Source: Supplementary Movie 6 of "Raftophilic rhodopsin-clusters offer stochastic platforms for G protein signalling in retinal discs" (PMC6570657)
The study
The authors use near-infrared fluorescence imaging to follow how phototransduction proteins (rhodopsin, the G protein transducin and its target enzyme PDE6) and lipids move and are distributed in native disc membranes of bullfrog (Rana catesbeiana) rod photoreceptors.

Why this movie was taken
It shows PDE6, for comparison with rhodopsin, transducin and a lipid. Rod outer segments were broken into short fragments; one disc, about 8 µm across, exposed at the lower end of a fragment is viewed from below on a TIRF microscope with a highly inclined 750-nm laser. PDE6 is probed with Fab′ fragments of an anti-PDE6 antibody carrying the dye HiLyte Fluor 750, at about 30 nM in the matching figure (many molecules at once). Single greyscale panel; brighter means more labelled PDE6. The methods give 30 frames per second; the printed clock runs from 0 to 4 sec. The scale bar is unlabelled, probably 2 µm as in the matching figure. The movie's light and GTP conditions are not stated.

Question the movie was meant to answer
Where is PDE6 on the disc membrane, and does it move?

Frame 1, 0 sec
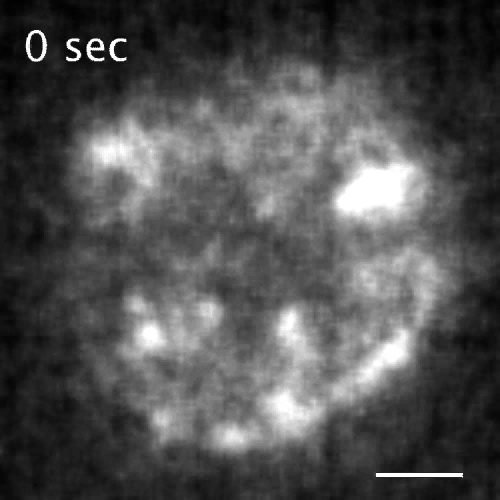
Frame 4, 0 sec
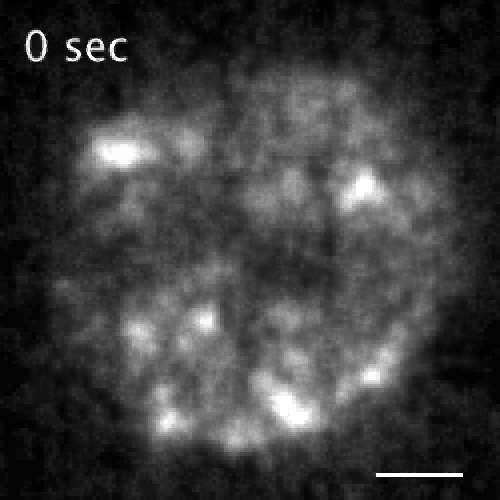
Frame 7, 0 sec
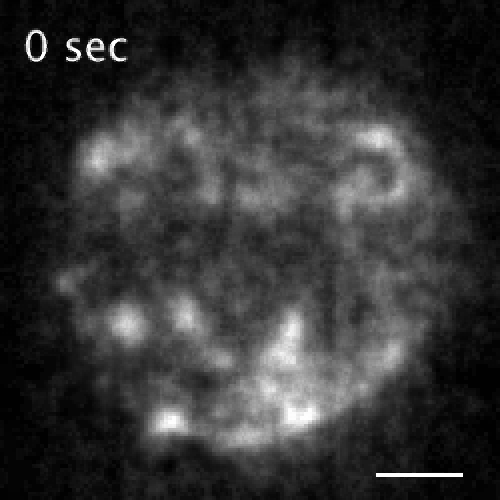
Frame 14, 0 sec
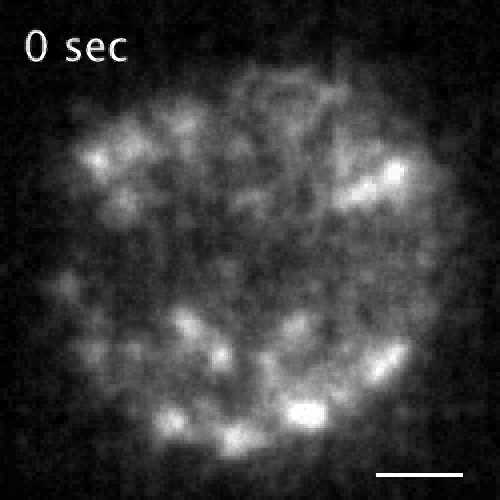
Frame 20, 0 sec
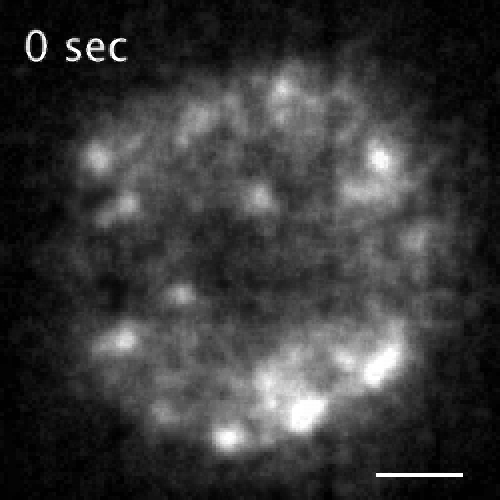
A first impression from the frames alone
PDE6 returns to a limited, spaced set of fixed margin addresses, which might map disc lobes or incisure ends. Seen: PDE6 repeatedly occupies nearly the same margin positions. The far flank is filled almost throughout. Its upper-margin neighbour fills in frames 18-20, 90, 107-112 and 139-140. The top margin fills weakly in 20 and 41, then clearly in 111-125 and 140-148. The early-patch flank margin fills in 76-85 and 111-116. The lower rim appears beaded in 27, 32, 76 and 157, with beads roughly 1-2 µm apart if the bar is 2 µm. Known: frog discs are divided into many lobes by incisures. Inference: rim sites with this spacing could be lobes or incisure ends where PDE6 is retained. The notes dropped incisures after following one changing arm, but the whole set of sites was not tested. Lasting patches of better antibody access are the main rival explanation.

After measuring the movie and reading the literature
PDE6 hot spots stay put on retinal disc
In one 4-second movie of one frog rod disc, label for a light-signalling enzyme stays at ten fixed spots, eight towards the edge and two well inside; the authors already report immobile edge spots, and nothing here ties them to the disc's natural clefts.

The cause of these spots cannot be tested here: no movie has a second PDE6 probe, a non-binding antibody control or an incisure marker. What can be tested is whether the spots stay put, and in this one disc they do.

Unwrapping the rim through time gives vertical bands. The rim profile of the first half predicts that of the second (r 0.92); in 95% of trials with 25-frame blocks rotated at random it stays below about 0.4. It survives removal of broad gradients and of the two brightest sites (0.86). Drift is at most 0.3 pixel. All ten of the strongest sites chosen in the first half exceed the control range in the second.

The first reader's wording needs correction. The strong sites do not empty and refill: they are occupied in about 70-100% of frames, with gaps typically one frame long. The intermittent addresses it names (upper-margin neighbour, top margin, right flank) are weak; of 16 weak sites, 14 beat a typical position but only one reaches the whole-disc 95th percentile, and none that of the rim. Two of the ten strong sites lie well inside, at 28% and 56% of the radius. Nine rim peaks are no more regularly spaced than random profiles. The test detects injected regular sites of equal brightness but mostly misses unequal ones, so regularity is unsupported rather than disproved.

Several results count against a confident PDE6 story. The lipid probe also has fixed rim spots (3 of 10 in one movie, 10 of 10 in the other), although rhodopsin has none (0 of 10). The fixed share of rim variation is only slightly larger for PDE6 than for the others. Bright sites still fluctuate with short memory, so a fixed place need not mean immobile molecules. Uneven antibody access or edge damage remains a live rival.

Incisures are possible but unproven. Frog discs have up to about 20, taken as reaching about three quarters of the radius, so edge and inner sites could both fit; ten unevenly grouped spots do not point to them.

The central fact is published. The paper says most PDE6 forms immobile hot spots at the periphery, citing this movie, and its averaged images show them in other discs, some changing within two minutes. Rim enrichment of PDE was reported earlier by immunogold in rat, with GARP2 discussed as a possible holder. What remains new is a small measurement on one disc: ten lasting sites, two inside, no detectable regular spacing.

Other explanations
1. Uneven Fab' access, stuck Fab' clumps, or folds and damage at the broken disc (about 0.35). For: lipid rim also has fixed spots; transducin has a lasting edge clump, which the authors ascribe to the axoneme. Against: many sites, in other discs too; 0 of 10 with the rhodopsin Fab', though that epitope is at rhodopsin's C-terminus and PDE6's is at the enzyme's far tip, so access may differ.
2. Lobe tips or incisure ends hold PDE6 (about 0.15; a sub-case of PDE6 enrichment). For: frog discs have up to about 20 incisures, taken as reaching about 75% of the radius, so rim and inner sites could fit. Against: no detectable regular spacing, sites grouped on the left and lower margin; no marker.
3. Illumination or tilt gradient (about 0.05): may brighten flanks, but the pattern survives high-pass filtering.
4. Chance recurrence of moving clusters (<0.02 for the ten strong sites); not excluded for the 16 weak ones.

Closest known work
PMC6570657 (opened; source, nearest): same immobile peripheral hot spots. Left as new: only numbers for one disc (ten lasting sites, two of them well inside, no detectable regular spacing).
PMC2610287 (opened): immunogold EM, rat; 19% of PDE within 25 nm of the plasma membrane in the dark, moving inward with light and GTP; GARP2 discussed as a possible rim holder. Same: rim enrichment. Differs: fixed tissue, radial only; the source saw no light effect.
PMC10361718 (opened): up to 20 incisures in frog rods; no PDE6 placement in passages read.
PMC2736152 (opened): petal-like lobes slow rhodopsin in amphibian discs; not PDE6.
PMC4207353 (not opened; search abstract): GARP2 binds PDE6 stoichiometrically.
The source's reference 44 on PDE6 behaviour was not identified.

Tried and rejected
Drift, column stripes, duplicate frames and brightness change as causes. Regular spacing: not found; test strong only for equally bright sites. First spacing run crashed and was redone. Emptying and refilling: gaps mostly 1-3 frames, not separable from flicker. Fixed spots unique to PDE6: rejected, lipid shows them. First rim comparison was inflated by single clumps in Movies 4 and 5; redone with clumps masked. Transducin's 10 of 10 in a check set aside as one clump.

